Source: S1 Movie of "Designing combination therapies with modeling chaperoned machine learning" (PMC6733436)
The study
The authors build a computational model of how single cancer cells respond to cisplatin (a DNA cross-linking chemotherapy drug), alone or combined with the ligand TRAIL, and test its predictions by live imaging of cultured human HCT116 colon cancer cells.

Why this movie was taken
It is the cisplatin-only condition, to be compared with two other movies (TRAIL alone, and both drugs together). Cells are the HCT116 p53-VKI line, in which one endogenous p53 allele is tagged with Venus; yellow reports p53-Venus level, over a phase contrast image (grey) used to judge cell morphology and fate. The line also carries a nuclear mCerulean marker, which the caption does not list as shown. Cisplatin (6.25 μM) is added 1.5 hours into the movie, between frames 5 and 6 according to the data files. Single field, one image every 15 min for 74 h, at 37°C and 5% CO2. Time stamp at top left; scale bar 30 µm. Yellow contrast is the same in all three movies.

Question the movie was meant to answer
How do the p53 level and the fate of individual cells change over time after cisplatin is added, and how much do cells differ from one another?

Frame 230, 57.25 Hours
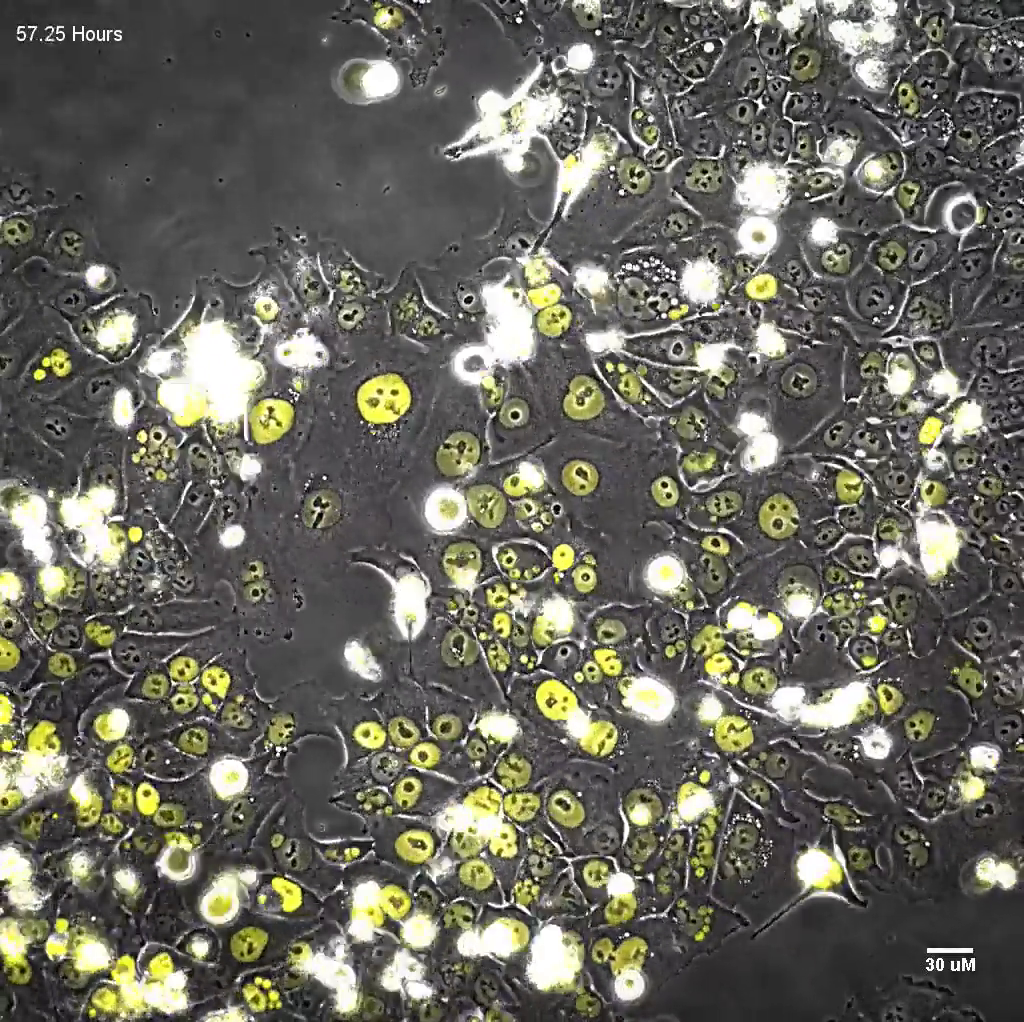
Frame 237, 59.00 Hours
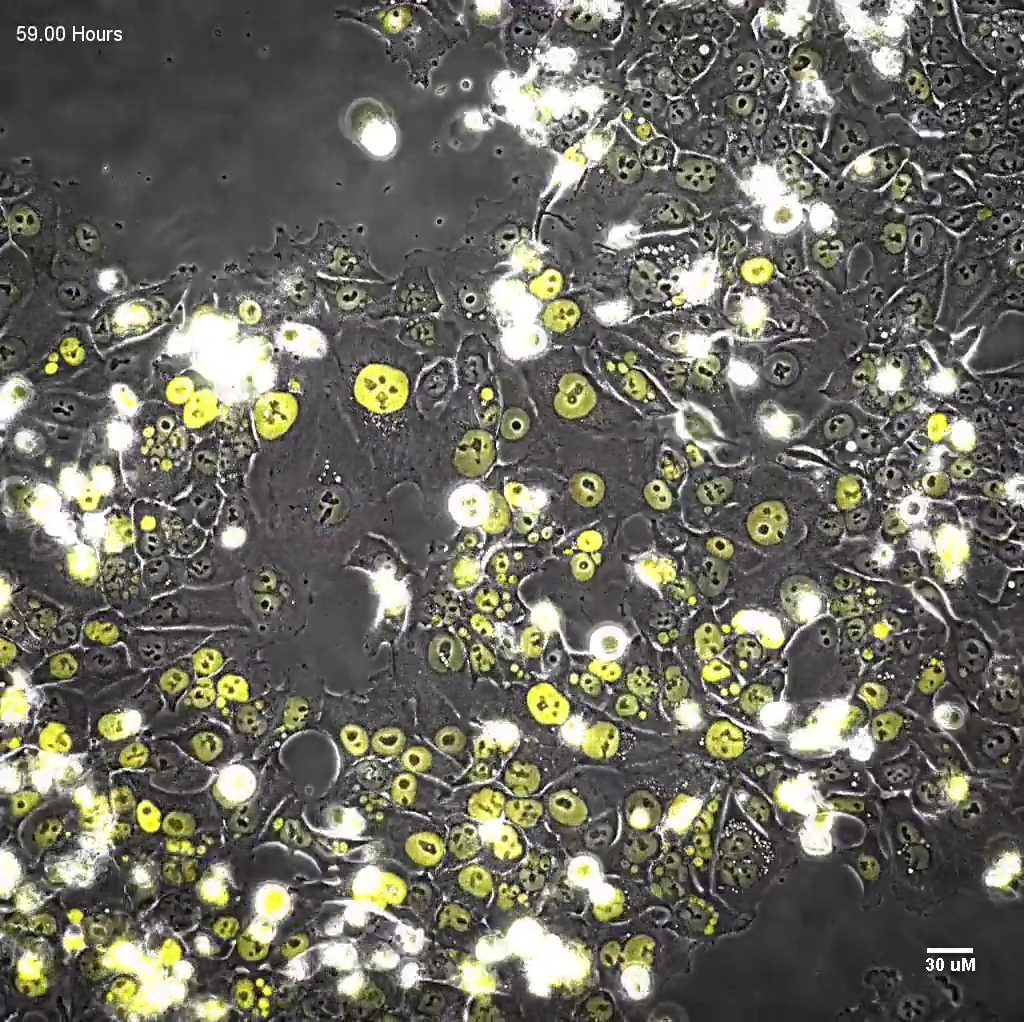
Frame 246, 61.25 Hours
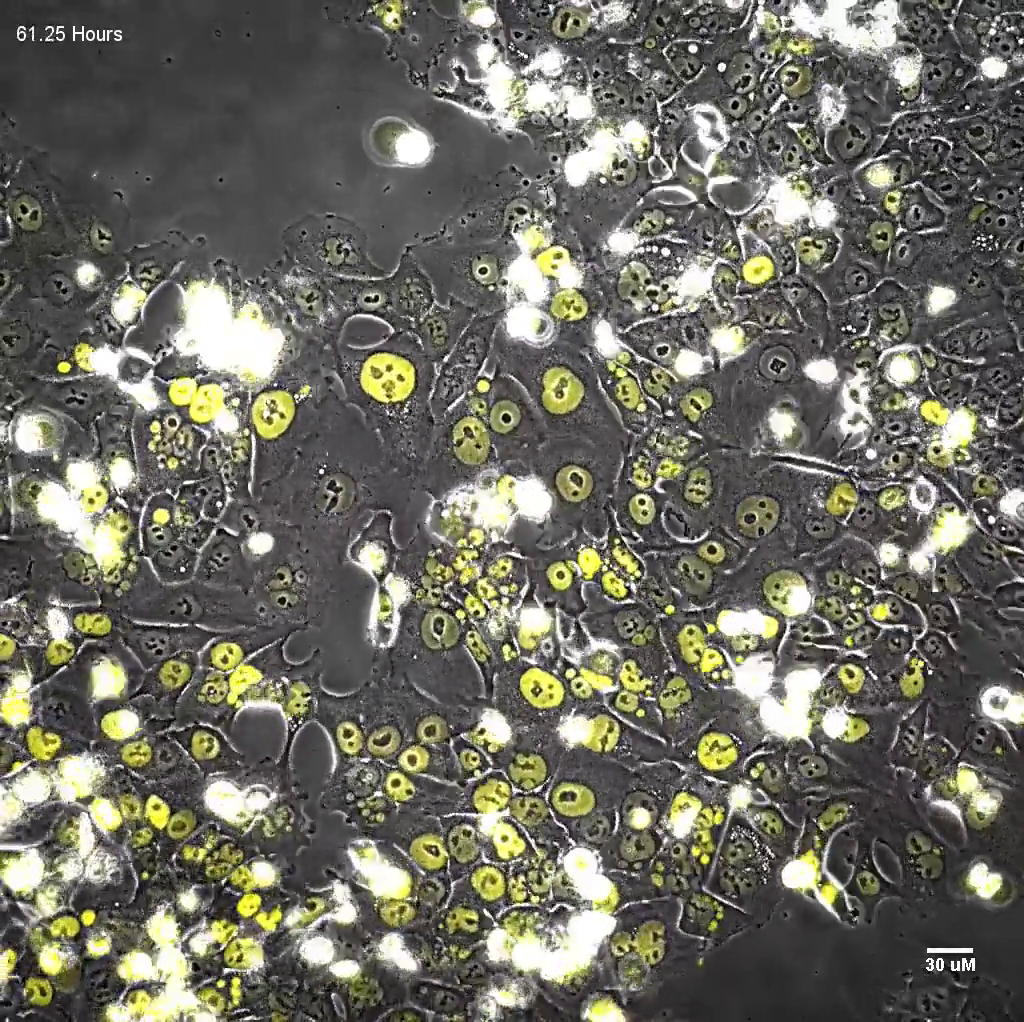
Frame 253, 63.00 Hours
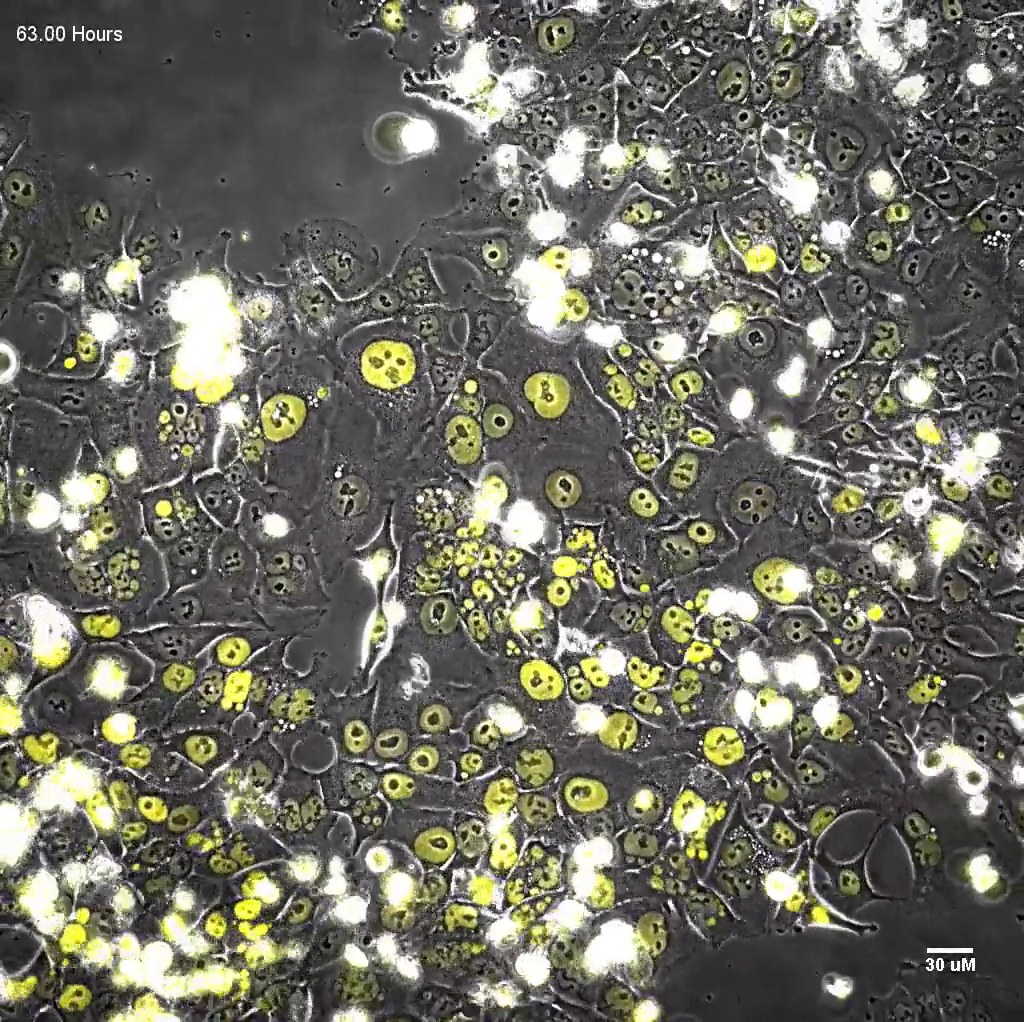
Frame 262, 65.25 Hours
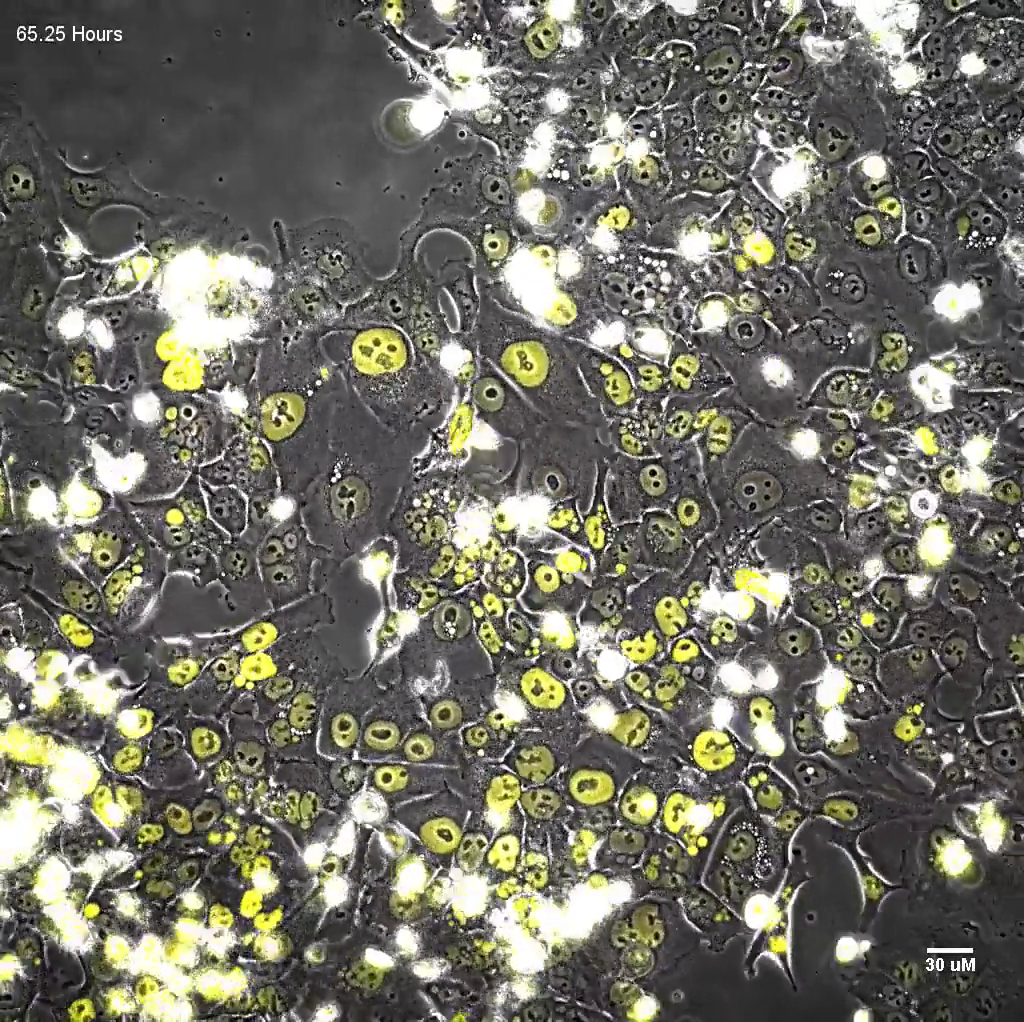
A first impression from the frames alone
A p53-high nucleus loses most of its p53-Venus within about two hours and stays low without dying or visibly dividing. Seen: the nucleus is clearly Venus-positive at 54.75 h and nearly grey at 57.00 h, while the giant nucleus beside it stays bright. The cell stays flat, keeps its nucleolar pattern and is still dim at 74 h. Known: p53 is short-lived once MDM2 can act on it. Inference: this looks like a single off-switch late in the damage response rather than one phase of repeated pulsing, because no second rise is seen for about 17 h. Completed repair, checkpoint recovery, or PPM1D/MDM2 induction could cause it. A second such fall was noted at 63 to 64.5 h.

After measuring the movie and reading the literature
A p53 pulse that ends within hours
After cisplatin, one flat surviving colon cancer cell built up p53 over about ten hours and lost most of it within about four, as several other cells in the field also did, and the film cannot tell a single event from one slow irregular pulse.

Two things could not be tested. No MDM2, PPM1D, p21 or damage marker is imaged and mCerulean is not shown, so the cause is open; and the film ends 19.5 h after this nucleus peaked, too soon to separate a lasting switch from slow irregular pulses.

The event itself is real in the one nucleus named. Followed by its phase texture, it keeps its nucleolar pattern while yellow excess falls from 89 at 54.75 h to 27 at 57.0 h and 8 at 58.75 h, then stays at about 6-21 to the end without death or division. Neighbours do not fall in step, nuclear area is constant, phase sharpness holds through the fall and background is flat, so dilution, focus, bleaching and display scaling do not explain it. The apparent half-life is 1.0-1.7 h, on display-scaled data.

The first reader missed the rise. The nucleus was dim until about 46 h and reached its peak in the next 8-10 h, so the fall ends a recent pulse and not a long plateau.

Eleven nuclei were tracked in this movie, chosen as neighbours or as screen hits. Ten lose at least 60% of their signal while flat in the tracked window. Steepest half-lives range from 1.28 h here, with two others at 1.37 and 1.53 h, to 6.12 h next door, so this cell is fast but not separate. A second peak is clean in three of 11 and beside debris in a fourth. Against simple repeated pulsing, seven of 11, including this one, show none, and this cell was watched longer after its peak than the 8.5-16.5 h gaps seen in the three that rose again. Most of the other six were followed for only 0-5 h at low level.

My preferred account, about 70%, is one irregular p53 pulse cleared by normal turnover; MDM2 as agent is inference. A lasting switch-off remains possible at about 18%. Falls also occur in the combination movie and in a few cells given TRAIL alone, so nothing ties them to cisplatin in particular.

The source paper already displays a similar survivor in Fig 4C, bright at 50 h and nearly dark at 70 h, and simulates such curves in Figs 2A and 3C. The nearest outside paper I opened, PMC3702437, reports irregular 6-40 h p53 pulses in arrested U-2 OS cells. What remains is a rough spread of decay speeds in selected cells, which the deposited traces, not available to me, could test.

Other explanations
(1) A single, lasting switch-off (repair or checkpoint recovery): about 18%. For: no second peak in A for 19.5 h after its maximum. Against: the high state was itself recent; 3 of 11 comparable nuclei rise again; recovery was not measured and no division was seen. Not excluded. (2) Early sign of death or general loss of nuclear fluorescence/protein synthesis: about 8%. For: lower phase contrast in the last frames; mCerulean, the needed test, is not shown. Against: flat and intact 15 h later. (3) Focus, bleaching, display, debris or tracking fault: about 4%. Against: checks. (4) Dilution by nuclear spreading: came out against; integrated signal fell five-fold at constant area.

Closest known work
PMC6733436 (source; opened): same cells, drug, dose; Fig 4C shows such a fall in one survivor; no decay time given. PMC3702437 (opened, passages): nearest outside paper; U-2 OS p53-Venus with etoposide, arrested cells pulse with periods of about 6-40 h, more than half irregular, Mdm2-dependent; other cell line and drug. PMC5556027 (opened, passages): model of cisplatin fractional killing, summarising Paek 2016 (not opened): p53 elevated between 5 and 50 h after treatment, rates differ greatly between cells. PMC6299096 (opened, passages): same line, 12.5 uM cisplatin; p53 onset related to fate and shared by sisters; nothing on decline in the passages read. PMC10673849, PMC9004066, PMC3906995: search results only. What is left as new: only a rough decay time, and its spread over 11 selected nuclei.

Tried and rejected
Dilution, focus loss, bleaching, duplicate frames, tracking swap: tested and rejected for A. My own earlier draft called the switch reading unsupported; the 11-nucleus re-rise count (3 clean, 7 none, 1 beside debris) made me weaken this to 'cannot tell'. The automatic screen (1060 tracklets in main, 22 unique hits after merging) recovered A as positive control, but also picked up debris and tracking slips; only eye-checked nuclei are used and no frequency is claimed. Hits (575,480) and (566,488) are one nucleus. c7 has 32 debris frames, so its re-rise is not counted as clean. c2 could be followed only to frame 120 and c1 to about 130, so their later survival is unknown. S2 examples are partly debris-contaminated.

